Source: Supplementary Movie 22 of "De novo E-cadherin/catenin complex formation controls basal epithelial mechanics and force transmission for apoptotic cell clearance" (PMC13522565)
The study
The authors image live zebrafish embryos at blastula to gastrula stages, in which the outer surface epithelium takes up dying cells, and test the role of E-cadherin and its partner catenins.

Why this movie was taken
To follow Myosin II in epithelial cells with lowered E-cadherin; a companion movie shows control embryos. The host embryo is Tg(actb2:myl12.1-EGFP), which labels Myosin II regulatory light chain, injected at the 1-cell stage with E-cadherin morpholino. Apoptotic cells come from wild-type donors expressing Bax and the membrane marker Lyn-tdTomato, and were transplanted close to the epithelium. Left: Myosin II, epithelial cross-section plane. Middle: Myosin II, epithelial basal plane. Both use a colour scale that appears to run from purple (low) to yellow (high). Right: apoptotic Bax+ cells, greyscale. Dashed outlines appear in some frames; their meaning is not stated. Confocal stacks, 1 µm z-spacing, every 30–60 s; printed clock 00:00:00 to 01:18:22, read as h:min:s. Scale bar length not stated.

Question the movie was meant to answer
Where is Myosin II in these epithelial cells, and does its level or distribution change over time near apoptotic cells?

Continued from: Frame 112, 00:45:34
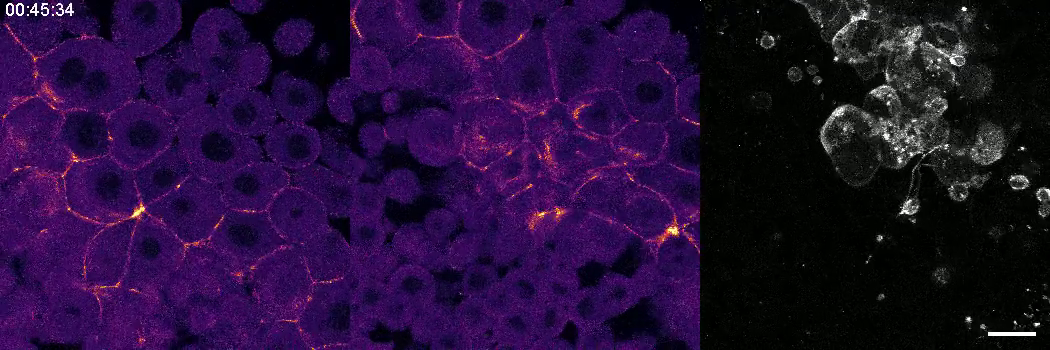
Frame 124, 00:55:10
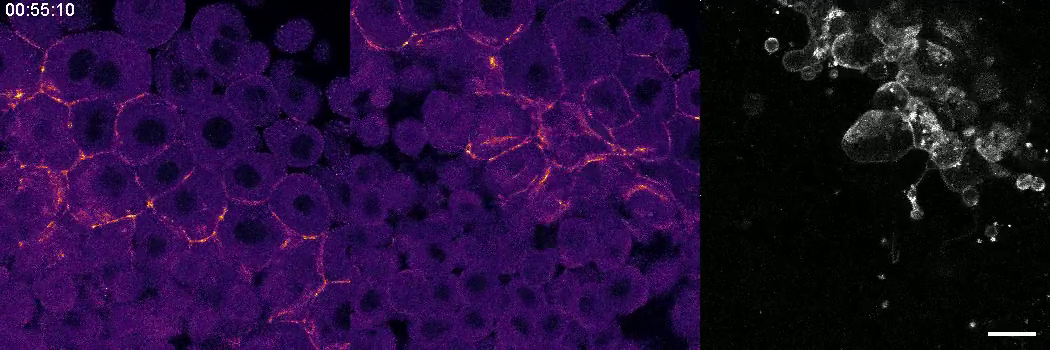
The epithelium holds basal Myosin II at two sites over the lower corpses, then trades them for longer bands. Besides the focus below the central Bax+ mass, a patch roughly over the left corpse strengthens from about 00:47:10, is densest at 00:51:10 to 00:51:58, and drops by 00:52:46. The focus below the mass becomes patchy, tightens into a short crescent from about 00:50:22 to 00:51:58, then fades. By 00:55:10, thin bands run along several borders and arcs curve inside a neighbouring cell. Another pulse giving way to border cables fits, but basal dark spaces also fill, so refocusing contributes. In cross-section, the focus at the division site shrinks to a small spot without its lumen reopening, as expected if constriction relaxes after sealing, though a shift in focus could also dim it.

The left corpse pushes a smooth, membrane-poor lobe downward, necked by 00:51:58, and loses it within 48 seconds, as the Myosin patch above it weakens; it then stretches sideways. Squeezing by the epithelial cortex could drive this, but so could the corpse's own blebbing, since timing alone cannot separate them. A bright rim also appears where it faces the central mass.

The tether thins to one visible strand, vanishes at 00:53:34 and returns, so it probably left focus rather than broke. Its end lengthens into beads without moving clearly closer. Uptake remains unproven.

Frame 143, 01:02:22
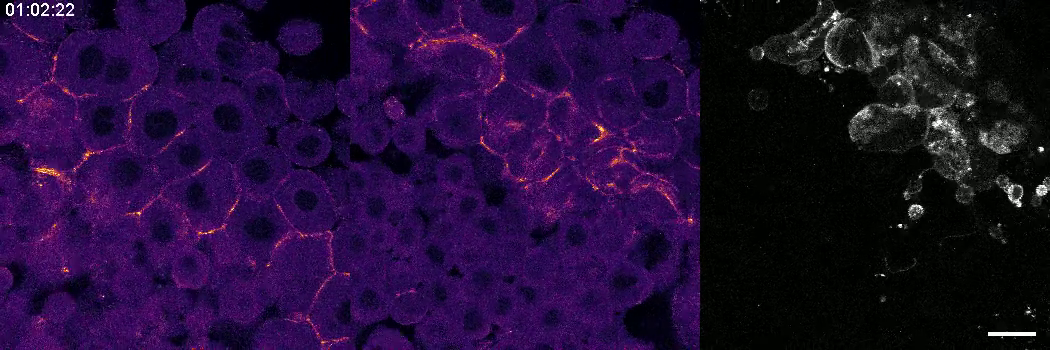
The epithelium again builds Myosin II at its basal cortex, now near both corpse clusters. A vertex focus near the upper cluster brightens by 00:57:34, hooks at 00:59:58, then spreads by 01:00:46 into a broad cable along an epithelial border, roughly over the upper corpses. Rings and arcs meanwhile rearrange in cells over the central Bax+ mass, ending with a dense angular focus there. This weakens the earlier contrast in which only the lower corpses had enrichment. Local contraction fits, but a bright junctional patch in cross-section, away from the corpses, shows that such rises need not be corpse-induced.

The tether breaks up at its end: by 00:57:34 its terminal bead has separated into a round vesicle that stays nearby, as expected if a beaded membrane tube pinches apart. The remaining stump later swells into a thin-walled loop, still attached. The left corpse stretches sideways again, and the upper bodies lengthen. Uptake remains unproven.

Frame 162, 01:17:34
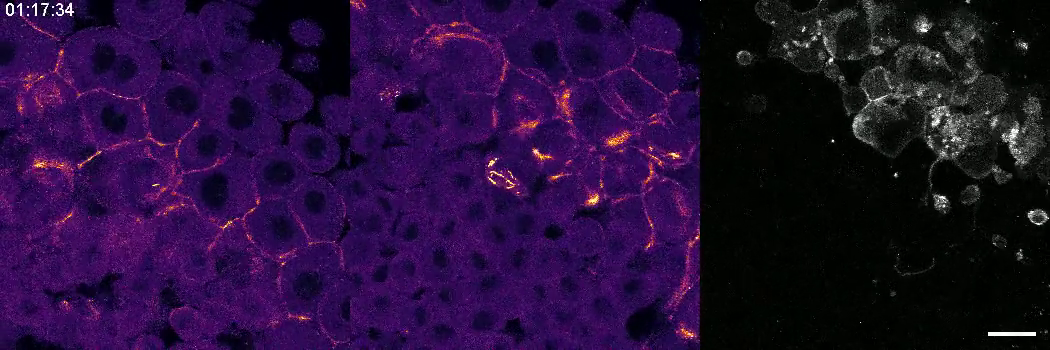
The epithelium sustains basal Myosin II near both corpse clusters but keeps reorganising it. The arched cable over the upper corpses persists, brightest around 01:08:46 to 01:10:22, then softens. Near the central mass, scattered bands join into a long branched cable by 01:15:10 and split into separate foci by 01:17:34. This fits repeated local contraction without steady closure; lowered E-cadherin has not abolished it. Cross-section junctions stay lined. A tiny Myosin ring shows in one epithelial cell at 01:07:58 only, with no Bax+ partner in its plane, so it is not evidence of uptake.

Intensely bright short rods appear just below the left corpse at 01:03:10, multiply into a cluster by 01:07:58 and persist. Rods show at the same site in cross-section by 01:11:10, and as a broken ring at 01:15:58, so they span some depth within one body. Without a clear Bax+ partner, they could be bundled Myosin in a stressed or dying host cell, or autofluorescent debris.

The central mass becomes compact and densely speckled by 01:04:46, probably as its membrane vesiculates, although refocusing is possible. A branch of its tether meets the terminal vesicle by 01:07:10 and a single stalk leads to it by 01:12:46, so my earlier pinching-off reading is now doubtful; contact looks uncertain again at the end. The left corpse gains a sharp, flat interface with an upper neighbour. Uptake remains unproven.

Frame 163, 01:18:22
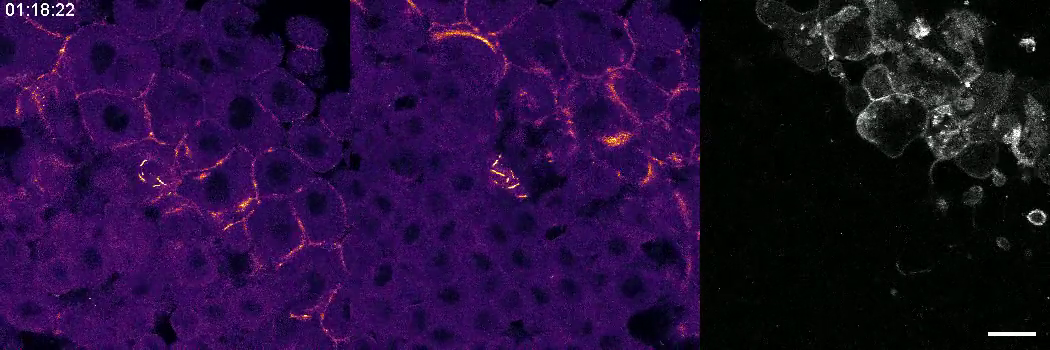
The epithelium's Myosin II pattern changes abruptly in these 48 seconds, but mostly because the tissue has probably moved so that both planes cut deeper. In cross-section, several cells gain Myosin-lined borders, and the bright rods, reduced to one a moment earlier, again form a broken ring, as at 01:15:58, while remaining in the basal plane. This supports one body spanning some depth, still without a Bax+ partner. The loss of several basal foci near the central Bax+ mass cannot be read as disassembly. One dense patch persists there, a neighbouring border brightens as a band, and the arched cable over the upper corpses remains.

The tether bends into a hook and its bright terminal vesicle dims, so contact remains unresolved; refocusing could explain this too.

Over the movie, epithelial cells with lowered E-cadherin keep junctional Myosin II and form recurrent basal foci and bands, often near corpses but not only there. No steadily closing cup or proven uptake appears; attributing that to reduced E-cadherin requires the control.

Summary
In this embryo the surface epithelium forms a barrier and, in earlier work, also engulfs dying cells. Myosin II tenses its junctions and basal cortex, and E-cadherin couples that network between cells. With E-cadherin lowered, neighbours still meet along Myosin-lined junctions, and one cell divides (nucleus lost by 00:19:11, split by 00:27:59).

Basally, Myosin II is far less steady. A partial ring or crescent lies near the central corpse mass from the start, thickens from 00:15:59 and becomes a dense patch at 00:19:11. It flares again at 00:26:23 and disperses by 00:28:47. An arc covers the right-hand corpse near 00:32:47, two compact foci form at 00:38:23, a patch covers the left corpse near 00:51:10, and longer cables follow from 00:55:10. Repeated local contraction probably contributes, but shifting focus does too.

Meanwhile the Bax+ cells bulge, recoil, shed pieces (00:06:23, 00:34:23–00:37:35) and vesiculate, and the cluster drifts across the field. Their signal roughly halves, so loss of a faint body is not uptake. Many corpses remain at 01:18:22. No closing cup and no uptake is demonstrated.

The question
The movie answers this largely for location and partly for change. Myosin II lines junctions and vertices, and concentrates basally in foci, arcs and cables, often roughly over corpses. Basal foci flare and fade over minutes. Junctional signal changes more slowly: in the left part of the epithelium it rises about one and a half times on the display scale over the first half hour, partly because the plane cuts deeper and a cell divides there.

In the companion control, bright basal Myosin covers mostly 0.3–1.3% of the field, against usually 1.4–2.5% here, and junctional signal lacks the same low start. The control epithelium also gains dark round inclusions (from one or two detected to about ten), as expected of internalised bodies; only one to three are detected here at any time. This agrees with the movie's own title, local enrichment and deregulation of Myosin II, and suggests less uptake. It is one movie each, with different corpse numbers and uncalibrated display and depth, and foci also form away from corpses, so cause is not shown.

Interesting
1. A dark slit opens between the two daughters of the divided cell (00:34:23), gains a Myosin rim and closes to a dense focus by 00:40:46. Weak adhesion may have delayed sealing. I am fairly sure of the site and closure, but not of the cause: control divisions also form dense Myosin vertices, though I saw no open gap at the site I checked. Membrane and ZO-1 labels over many divisions, with and without the morpholino, would test this.

2. Intensely bright short rods appear at 01:03:10 and span both planes by 01:11:10, within one body lacking a clear Bax+ partner. They could be bundled Myosin in a stressed or dying host cell, or autofluorescent debris. The rods are clear but their identity is not. Actin and caspase reporters, and imaging in non-transgenic embryos, would help.

3. A Bax+ membrane tether persists, branches and beads (from 00:23:11, clearest at 00:38:23) without reeling in its end. It could hold fragments near the corpse and so affect clearance. I am fairly sure that it is a tether, but its role is a guess. Laser cutting it and tracking the fragments' fate would test this.

